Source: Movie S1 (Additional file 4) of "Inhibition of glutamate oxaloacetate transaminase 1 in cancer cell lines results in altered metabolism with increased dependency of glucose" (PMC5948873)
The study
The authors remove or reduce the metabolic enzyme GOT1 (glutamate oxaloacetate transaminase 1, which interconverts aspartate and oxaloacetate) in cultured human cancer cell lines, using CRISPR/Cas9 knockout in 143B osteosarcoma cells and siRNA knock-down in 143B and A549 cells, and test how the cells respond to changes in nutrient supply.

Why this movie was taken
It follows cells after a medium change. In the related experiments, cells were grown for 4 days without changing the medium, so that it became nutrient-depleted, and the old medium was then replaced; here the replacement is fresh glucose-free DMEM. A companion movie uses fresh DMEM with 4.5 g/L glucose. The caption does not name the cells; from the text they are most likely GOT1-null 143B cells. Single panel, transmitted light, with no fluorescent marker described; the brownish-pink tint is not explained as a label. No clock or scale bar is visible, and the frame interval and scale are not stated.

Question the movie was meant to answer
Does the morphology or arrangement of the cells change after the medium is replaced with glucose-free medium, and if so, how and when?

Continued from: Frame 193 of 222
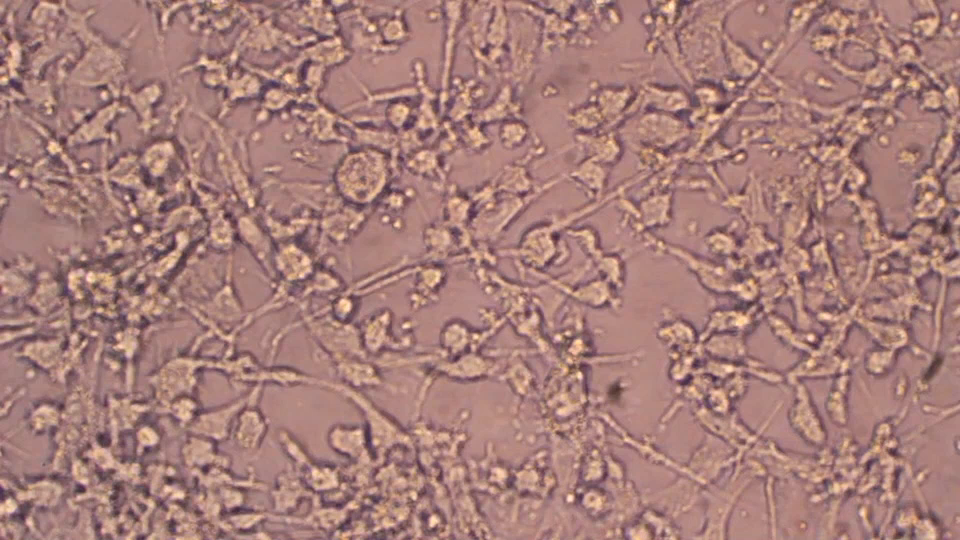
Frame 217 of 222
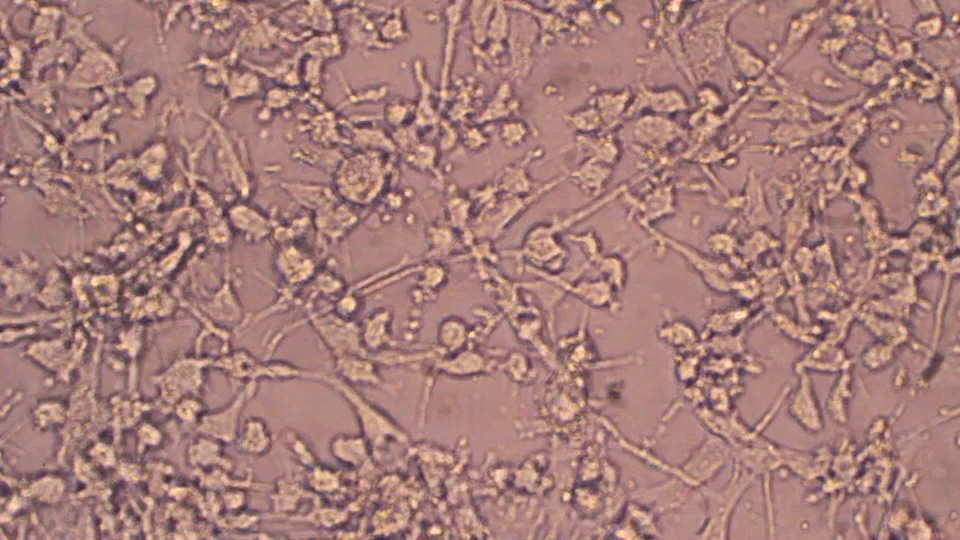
Contraction is now severing some cell-to-cell connections. To the left of the long process, an elongated cell that had reached the bright granular cell below it draws in its lower end, mainly between frames 196 and 206, and then holds as a compact oval, leaving clear substrate between the two. Release of its distal adhesions under actomyosin tension would explain this one-sided shortening, which argues that some contractile function remains.

Beneath that process, the ragged, granular cell keeps nearly the same size, but the beads on the curved strand at its side come away from it and line up as a short, separate row. Their earlier link to the strand favours a beading, breaking retraction fibre, though apoptotic fragments remain possible. The hanging cell stays small and lobed, with no re-spreading, and the two teardrop-shaped cells on the right draw up slightly on their strands. The large round cell continues to shrink.

The fan-shaped cell and main cords persist. Fresh medium without glucose has therefore not visibly restored spreading in this patch. Energy or aspartate shortage remains a possible cause, but nothing in the images reports either, and earlier starvation damage would look the same.

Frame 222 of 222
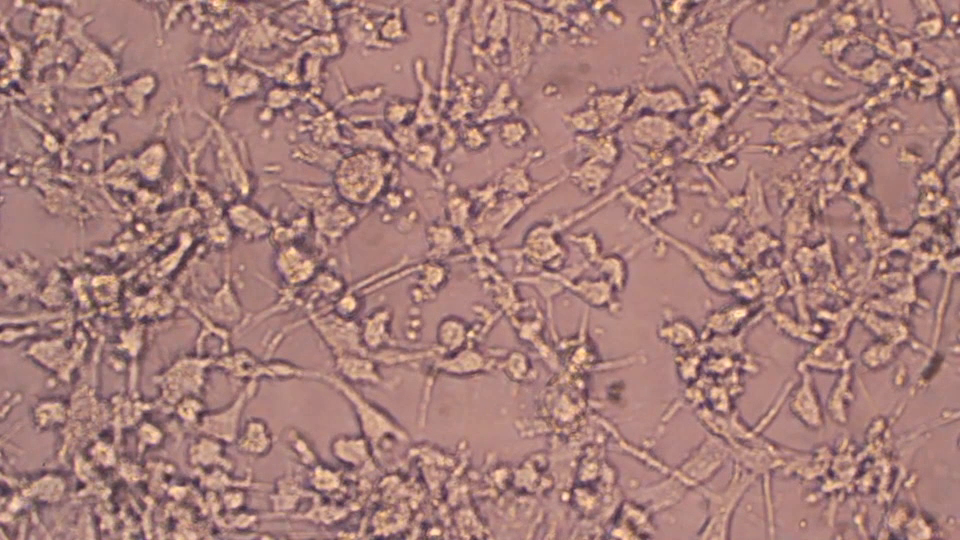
The patch ends partly contracted but still attached: the main cords, the fan-shaped cell and the long process hold, and this last short interval brings no wave of detachment and no general re-spreading. The beads under the long process and the small lobed cell on its strand stay in place, so neither re-forms a spread cell. The teardrop-shaped cells on the right are almost unchanged.

Just right of the central cord, a thin triangular web with a downward strand becomes clearer. It could be a small lamella or a retraction fibre stretched under tension; if it is a lamella, some protrusive capacity remains.

Over the settled part of the movie, cells progressively lose spread area and some become ragged or fragmented, without recovery of the layer. That would fit amino acids alone failing to sustain GOT1-deficient cells. However, cells in the glucose companion also become compact and open wide clear gaps, so the retraction is not shown to be specific to missing glucose; prior starvation damage, or handling and imaging, could drive it in both. Morphology alone cannot identify ATP or aspartate shortage, or prove death.

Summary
These cancer cells, most likely GOT1-null 143B, stay spread when integrin adhesions and actin protrusion balance actomyosin contraction. Lost GOT1 probably limits their supply of aspartate and their NADH shuttling, leaving less flexibility when fuels run short. The layer already held spindles, polygonal cells and refractile rounded cells at frame 1. Stage movement changed the field by frame 6, so I can follow change only within the patch that settled at frame 7.

There, cells changed little until about frame 50. Remodelling then roughly doubled in pace by about frame 90 and stayed at that level. Clear, smooth substrate began to widen after about frame 70 and grew fastest from about frame 125 on, from about 0.5% of the patch to more than 4% by frame 211 on a strict measure. Between frames 91 and 112 many flat cells drew in, and by frame 155 the crowded right side had opened and single processes had recoiled. From frames 155 to 222 more cells became compact, ragged or granular, connecting strands were released, and beads formed beside one cell. The main cords and a few spread cells persisted. Adhesion and protrusion therefore probably declined cell by cell while contraction continued. The frame interval is unknown, so these are not rates.

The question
Partly answered. Cell shape and arrangement do change: broad, flat cells progressively become compact, tethered or ragged, and a fairly continuous layer becomes a network of strands and clumps with wider gaps. Comparing frames 7, 91, 155 and 222 shows this. I saw neither general re-spreading nor mass detachment. Frames 1 to 6 cannot serve as a baseline because the field changes, and the moment of medium replacement is not identifiable.

The glucose companion also loses spread area: flat cells become compact and clear substrate rises from about 0.1% to over 5% of its field, over a similar number of frames. One field each, with unstated frame intervals, does not allow a fair comparison of rates, but it means retraction here cannot be assigned to missing glucose. Loss of GOT1, earlier depletion, and handling or imaging are not separated either, and death is not proven. Replicate fields on a known clock, GOT1-positive cells and a viability marker are needed.

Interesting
First, strands outlast cell bodies: the main cords hold to frame 222 while attached cells contract. They could be retraction fibres or stable processes whose adhesions resist stress. I am confident of the persistence, not of the mechanism. Imaging actin, microtubules and paxillin, with and without a myosin inhibitor, would test it.

Second, the large compartmented cell stays round and undivided from frame 7 to 222. It keeps its size until about frame 135, then its outline shrinks by roughly 20% in area by the end, while its contents slowly rearrange. It could be vacuolated, multinucleate or an entotic cell holding an engulfed neighbour; glucose deprivation promotes entosis in MCF7 cells (PMC9402552). My confidence in any one is low. Nuclear and membrane labels with LysoTracker and confocal imaging would separate them.

Third, decline is uneven: the fan-shaped cell remains spread as neighbours become ragged. It may have larger fuel reserves, less prior damage or better contacts. The difference is clear in this patch, but its cause is a guess. Single-cell ATP and NADH/NAD+ sensors, followed by death dyes and aspartate or pyruvate rescue, would test it.

